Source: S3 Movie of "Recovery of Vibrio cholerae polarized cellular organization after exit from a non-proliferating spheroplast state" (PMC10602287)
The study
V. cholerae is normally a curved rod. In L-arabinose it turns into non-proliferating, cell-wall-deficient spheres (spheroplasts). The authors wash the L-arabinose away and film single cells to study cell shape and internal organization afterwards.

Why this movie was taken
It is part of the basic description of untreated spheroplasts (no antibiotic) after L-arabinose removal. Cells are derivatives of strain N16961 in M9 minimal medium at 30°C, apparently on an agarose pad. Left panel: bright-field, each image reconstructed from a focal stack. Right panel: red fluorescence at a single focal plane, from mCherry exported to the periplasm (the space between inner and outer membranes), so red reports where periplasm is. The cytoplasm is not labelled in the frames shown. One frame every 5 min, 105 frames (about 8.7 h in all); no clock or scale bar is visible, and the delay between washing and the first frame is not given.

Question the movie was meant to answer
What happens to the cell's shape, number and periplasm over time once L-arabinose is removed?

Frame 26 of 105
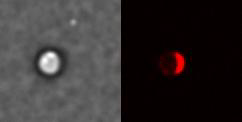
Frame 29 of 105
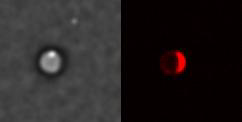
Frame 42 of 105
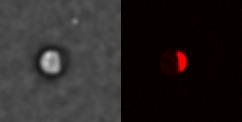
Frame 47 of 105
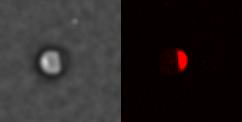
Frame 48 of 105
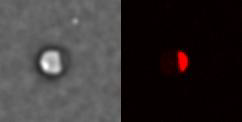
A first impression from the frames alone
Cytoplasm wraps the periplasmic pocket while the pocket keeps its area. Frames show the pocket going from crescent to D to oval to near-circle, while the facing cytoplasm goes from bowed outward to flat to concave, then sends two horns around it until it looks like a dark hole in frame 57. The notes report almost constant pocket area up to then. Inference: inner membrane is added and advances along the outer membrane from the pocket's edges, as if the two membranes zip back together. A fixed trapped volume then rounds up. This resembles engulfment during sporulation in geometry only. Zipping by restored wall-outer membrane tethering, or tension minimisation by a growing inner membrane, would both fit.

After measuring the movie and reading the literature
Recovering cell wraps around its swollen periplasm pocket
In four of six filmed cholera cells returning to growth, the cell body flattened against and then wrapped around a one-sided pocket of excess periplasm; the source paper already describes this as "periplasmic engulfment" and shows that a wall-synthesis inhibitor blocks it.

Limits first: nothing here tests the cause of wrapping. Inner membrane, new wall, lipid supply and tethers were not labelled or perturbed in these movies apart from wall inhibitors, and pocket volume was not imaged.

The observation is real. In the main movie the pocket's inner edge goes from bowed outward by the cytoplasm (+2.3 px, frame 29) through flat (frame 46) to bulging into the cytoplasm (-3.9 px, frame 56), while its chord shortens from 20.3 to 14.1 px, mostly in about 40 minutes. Bright-field shows two horns closing round it.

Four of six cells opened do this: the main movie, S1, S2 and, with A22, S16. A cytoplasm label confirms the horns in S1 and S2. Two cells differ. S5, untreated, stayed flat for about 225 minutes with a lengthening chord and turned concave late. The one cefsulodin cell flattened with sharp corners but did not wrap its pocket; indentation was at most 1.4% of cell area to frame 90, where the same measure finds 37% in A22 and 6% in the main movie. Later it does show a small notch on that face (4.0% at frame 120), which counts against a complete absence of local concavity.

'Area kept' holds between the D shape and the circle: ratios 0.93-0.98 in three of three red-labelled pockets at thresholds 80 and 128, but 1.10-1.14 at threshold 200 in S1 and S2. Area falls before and after this step in the main movie. A symmetric lens that rounds up at fixed volume should enlarge in section; simulation therefore favours a final volume of 0.6-0.9 of the start in each pocket, with a few settings at the highest threshold compatible with no loss. 'Fixed trapped volume' is thus doubtful, not disproved; red is clipped and single-plane.

Rim zipping remains an inference. In Fig 2B PBP1a covers the whole facing membrane before it turns concave, which fits growth over the face as well.

The source paper already reports this. It calls it periplasmic engulfment, finds the initiating bulge in 93.5% of 820 reversions, shows the shapes in Fig 1A, and tests class A PBPs, the Rod complex and FtsZ. Figs 4A and 6 show similar notched or enclosed pockets. One-sided condensed periplasm in antibiotic-induced spheres was known earlier. What is left as new is a curvature time course and a tentative volume loss. I score it low.

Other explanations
1. Whole-face growth and inward buckling: for, PBP1a lies along the whole face and cytoplasm grows; against, the chord also shortens by a third in about 40 min. About 40% as main driver; not separable from a rim zipper here.
2. Passive rounding by tension at fixed pocket volume: for, the pocket ends near-circular and its area rises at threshold 200 in S1 and S2; against, predicted area rise is absent at lower thresholds in 3 of 3 pockets if they are symmetric, and the cefsulodin cell does not wrap. About 15%.
3. Drainage of the pocket drawing the cytoplasm round: for, modelled volume fall, and after f57 the pocket shrinks to 62 px (threshold 128, f72) as dim periplasm elsewhere brightens; against, does not alone explain horns or the cefsulodin cell. About 30% as a contributor.
4. Rotation of a fixed cap: for, single-plane red; against, gradual change with the pocket on a steady side, two horns, same sequence in S1, S2 and S16. About 3%.
5. Clipping or focus artefact: against, bright-field from a 32-plane stack shows the notch independently. About 2%.

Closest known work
PMC10602287 (opened, source paper, nearest): same process and same movie, with aPBP dependence and PBP1a/FtsK localisation. Left over: curvature and chord time course, and a tentative volume loss.
PMC4401780 (opened in part): antibiotic-induced V. cholerae spheres have periplasm condensed into one compartment that pushes the cytoplasm aside; same starting anatomy, no wrapping in the passages read.
PMC5158138 (opened in part): B. subtilis spore engulfment; with peptidoglycan synthesis inhibited the septum still curves but the leading edge mostly does not migrate. Similar geometry; the engulfed object is a cell.
Not opened, abstracts only: PMC5771553, PMC7156740, PMC7264237.

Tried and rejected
Integrated red as protein amount: clipped, rejected. Raw volume of revolution (2771 to 1709, main f44-56, threshold 80): blur inflates long shapes, rough guide only. First simulations replaced by one applied to three pockets; 'protein amount fixed' fits poorly in most settings (rms 0.10-0.25, 0.05-0.08 in the deeper-blur ones) and is not relied on. Cefsulodin hull values from f140 on (17% and above): outline confused by a new bump, dark spots and corners, so neither used for nor against. S5 as clean negative: rejected, it turns concave late. No micrometre speeds: no scale in the movie.

